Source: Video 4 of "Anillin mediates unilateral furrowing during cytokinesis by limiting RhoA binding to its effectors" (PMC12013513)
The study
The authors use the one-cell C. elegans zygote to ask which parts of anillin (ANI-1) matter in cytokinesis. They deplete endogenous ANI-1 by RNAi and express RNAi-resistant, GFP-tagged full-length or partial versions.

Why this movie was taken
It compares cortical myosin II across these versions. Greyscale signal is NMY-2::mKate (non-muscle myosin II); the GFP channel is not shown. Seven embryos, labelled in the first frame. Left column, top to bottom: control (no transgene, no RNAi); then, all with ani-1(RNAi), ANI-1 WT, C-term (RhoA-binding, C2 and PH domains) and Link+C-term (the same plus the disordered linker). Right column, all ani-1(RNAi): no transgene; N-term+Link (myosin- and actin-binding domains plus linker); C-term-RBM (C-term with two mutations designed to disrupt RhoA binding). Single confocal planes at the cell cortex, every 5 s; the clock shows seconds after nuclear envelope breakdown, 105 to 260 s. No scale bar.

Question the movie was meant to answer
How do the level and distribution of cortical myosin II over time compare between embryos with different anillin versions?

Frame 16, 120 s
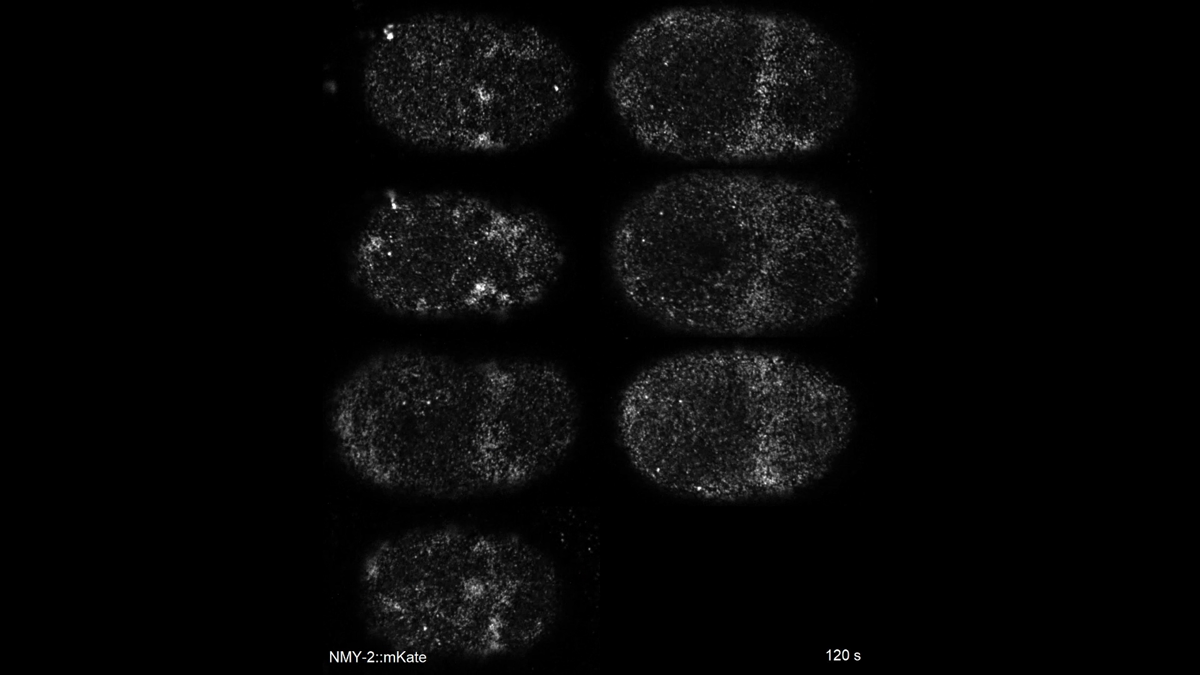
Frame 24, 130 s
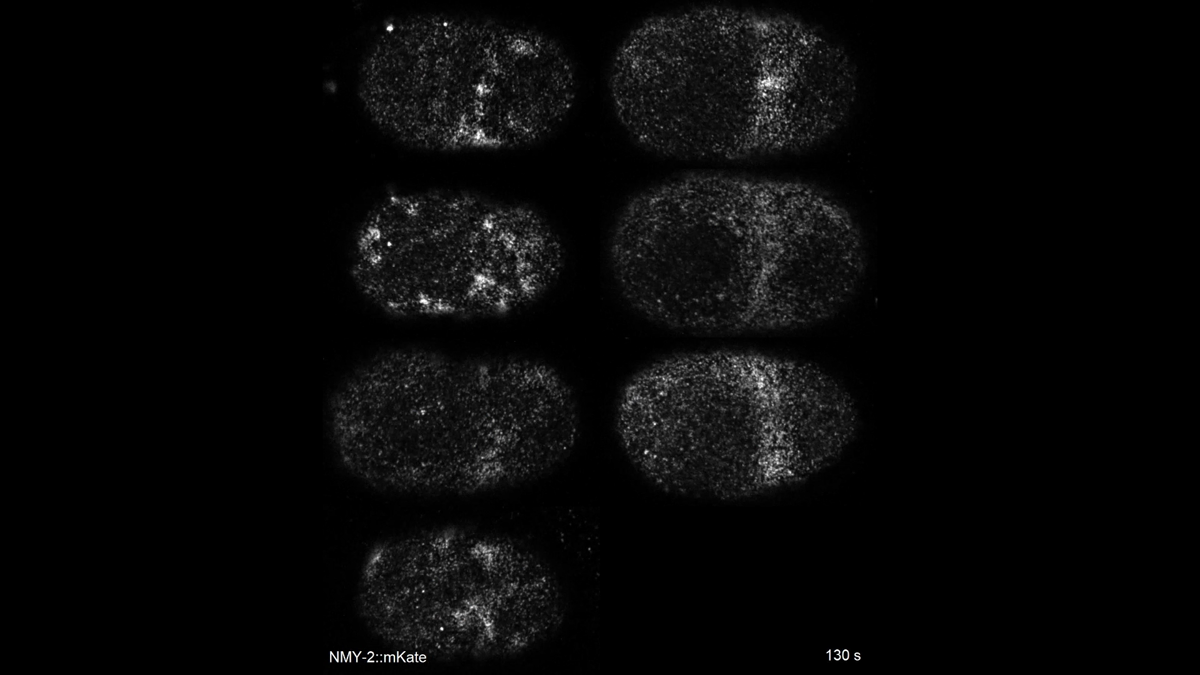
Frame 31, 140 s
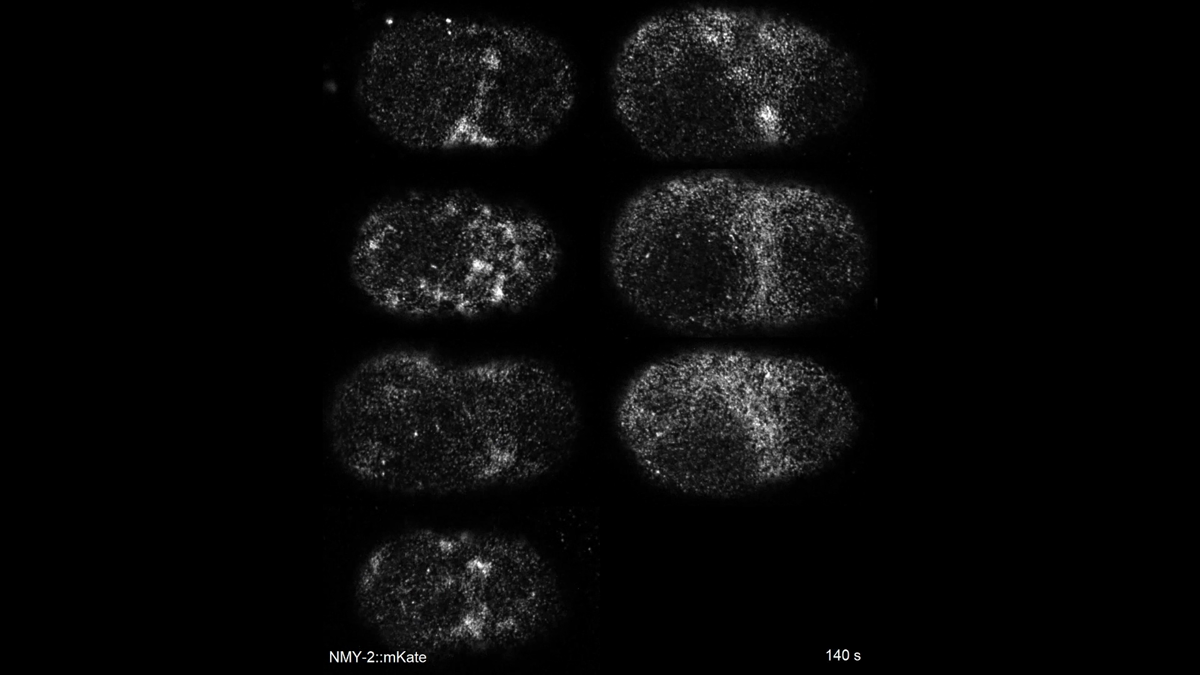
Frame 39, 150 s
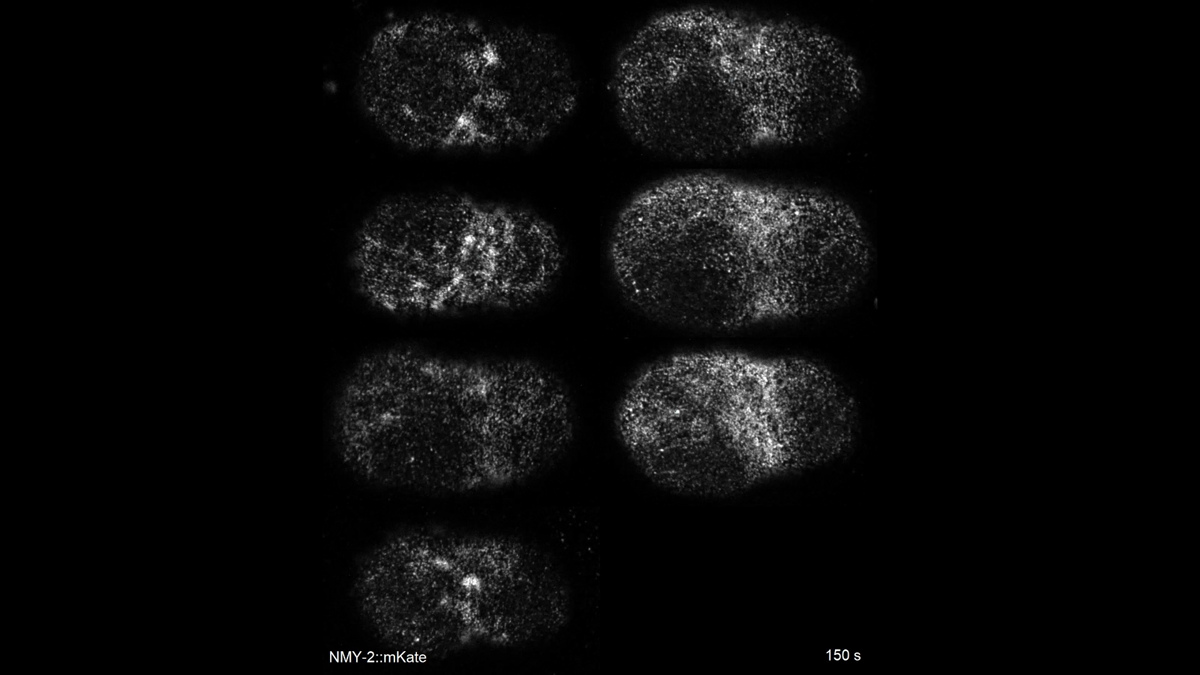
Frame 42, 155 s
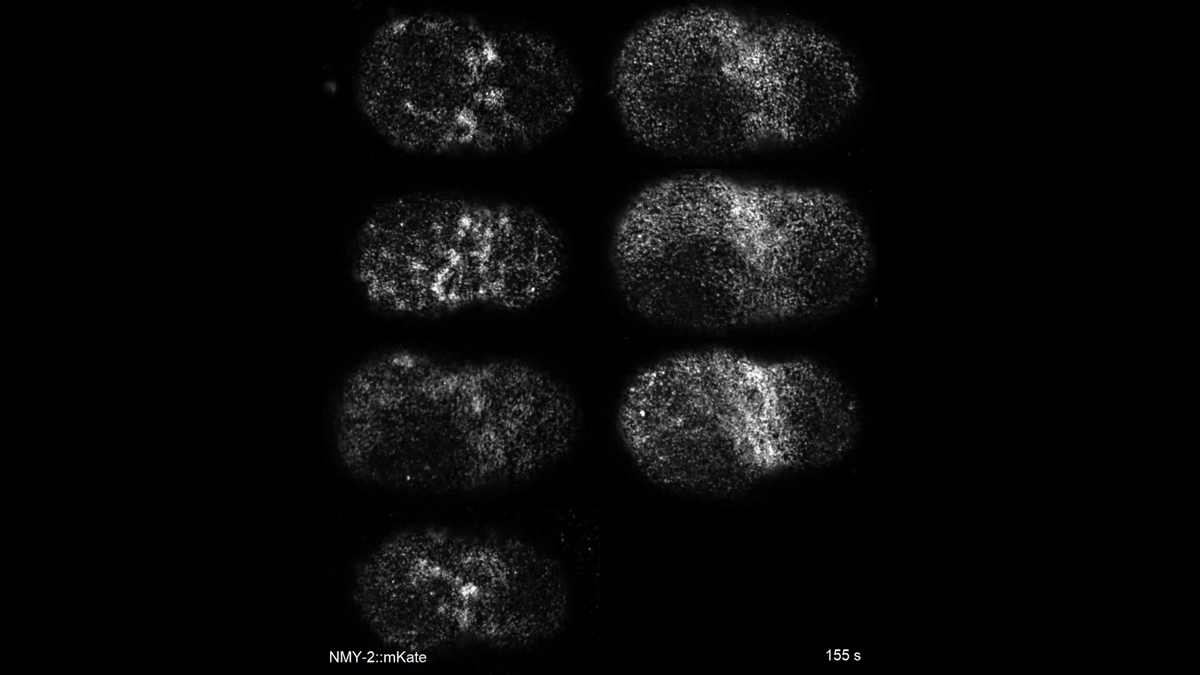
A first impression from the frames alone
The disordered linker goes with coarse, compact myosin foci without the N-terminal myosin- and actin-binding domains. Link+C-term carries compact, bright foci like control and WT, while C-term, which lacks only the linker relative to it, has softer patches. Myosin coarse-graining therefore does not need anillin's direct myosin and actin contacts in this embryo. Inference: the linker could concentrate anillin with active RhoA at the membrane, for example by self-association or importin or partner binding, and so localise RhoA output. Link+C-term was already patchier at 105 s, so a pre-existing difference could contribute.

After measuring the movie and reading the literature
Myosin clumps form without anillin's myosin-binding end
In the one dividing worm embryo shown whose anillin lacked the parts that bind myosin and actin, myosin still gathered into coarse clumps, whereas in the one embryo whose anillin also lacked most of the flexible linker it stayed more spread out; whether this holds in other embryos is untested.

What is missing comes first. There is one embryo per anillin version, no RhoA probe, no match for anillin level and no linker replacement, so cause is untested.

Myosin II in the dividing worm zygote gathers into cortical patches that depend on anillin. The obvious idea is that anillin holds myosin through its N-terminal binding domains. The one Link+C-term embryo lacks those domains and still has patches.

That much is solid. At focus scale its equator is as contrasted as the full-length rescue (0.201 and 0.197; control 0.242), while C-term equals no anillin (0.145 and 0.143). Link+C-term is higher in 13 of 13 images and in every region tried, and blur, haze and saturation do not explain it. Fine noise is equal. Other measures are less kind: a broader-scale contrast barely separates the two, counts and sizes of foci overlap, and Link+C-term foci change faster than control foci. The difference was already there at 105 s and shrinks by 180 s.

The first reader's interpretation needs two changes. C-term keeps the end of the linker, so the stretch in question is about residues 461-680. And the linker is confounded with dose: cortical GFP is about 0.63 of full length with it and 0.33 without. The linker also strengthens binding to active RHO-1 about 3.5-fold in vitro, which could drive both. Self-association and importin binding are untested.

The GFP panels show Link+C-term anillin itself in coarse foci, and C-term as a band with small puncta. By eye, GFP and myosin foci match in what looks like the same embryo. A C-terminal anillin probe and myosin are known to share foci. ROK patches are broader, not absent, without anillin, so anillin may compact patches rather than create them. Video 8 leans the same way, weakly, with one value out of order.

The authors print these pictures but measure only level. Asked about the 'dotty' pattern, they replied that patches probably require myosin binding to anillin and were not analysed. What is left as new is one embryo that argues otherwise; I found no paper testing it, though Maddox 2005 and Lebedev 2023 were not open to me.

The deciding test is patch contrast in the existing 11 Link+C-term and 15 C-term recordings, matched for GFP level. If most of the 11 are diffuse, the finding falls. If patches follow level alone, the linker has no special clustering role, but the N-terminus would still be dispensable.

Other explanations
(a) Amount rather than linker chemistry: Link+C-term is about twice as abundant on the cortex as C-term at 180 s. For: explains softer C-term patches. Against: nothing decisive; N-term+Link at C-term's level also lacks foci, but it does not bind RHO-1. About 0.35; it overlaps with the main explanation. It would not restore a need for the N-terminus.

(b) Embryo variation, timing or leftover endogenous ANI-1: one embryo each, difference present from 105 s. Incomplete RNAi would give control-like foci and cannot be excluded here. Against: the GFP fragment is itself in foci; Video 8 leans the same way. About 0.3.

(c) Focus, noise or display: the Link+C-term panel has specks outside the embryo, perhaps another session. Against: equal fine contrast and noise floor, blur and haze tests. About 0.03.

(d) Septin or C2-lipid clustering of the C-terminal part, favoured by the linker: untested, compatible with the main explanation. About 0.15.

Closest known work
PMC12013513 (source, opened): nearest. Same embryos and images; reports level, linker-enhanced RHO-1 binding, and Link+C-term rescue of ring asymmetry and unilateral furrowing. Left as new: the foci by fragment, and that one embryo goes against the authors' expectation that patches need the N-terminus.

PMC5354522 (opened, find only): nearest outside the source. ANI-1 AH+PH probe for active RhoA and myosin share pulsatile foci in the zygote. Same: C-terminal anillin marks myosin foci. Differs: in the passages read, used as a probe; no truncation comparison after anillin depletion.

Maddox 2005 (not opened; cited): patches depend on ANI-1. Budnar 2019 (not opened; summarised): human anillin C-terminus enriches RhoA in PIP2 clusters. Lebedev 2023 (not opened; summarised): under latrunculin, NMY-2 structures persist with C-term and do not co-localise with it. Any of these could hold a relevant panel I have not seen.

PMC8714119, PMC10709429 (abstracts only): sea urchin myosin-anillin-septin clusters; anillin-dependent mechanosensation; no such domain test in the abstracts.

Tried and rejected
Defocus, noise, haze and saturation as the cause: tested, not sufficient. Longer-lived foci: rejected. More or larger foci by threshold: no clear difference. 'Lacks only the linker': wrong. The 3-12 px SD: separates poorly because it includes the smooth band; reported, not dropped. First robustness run gave no output, rerun as a check. Figure files are not readable by script, so two-channel offsets are by eye.

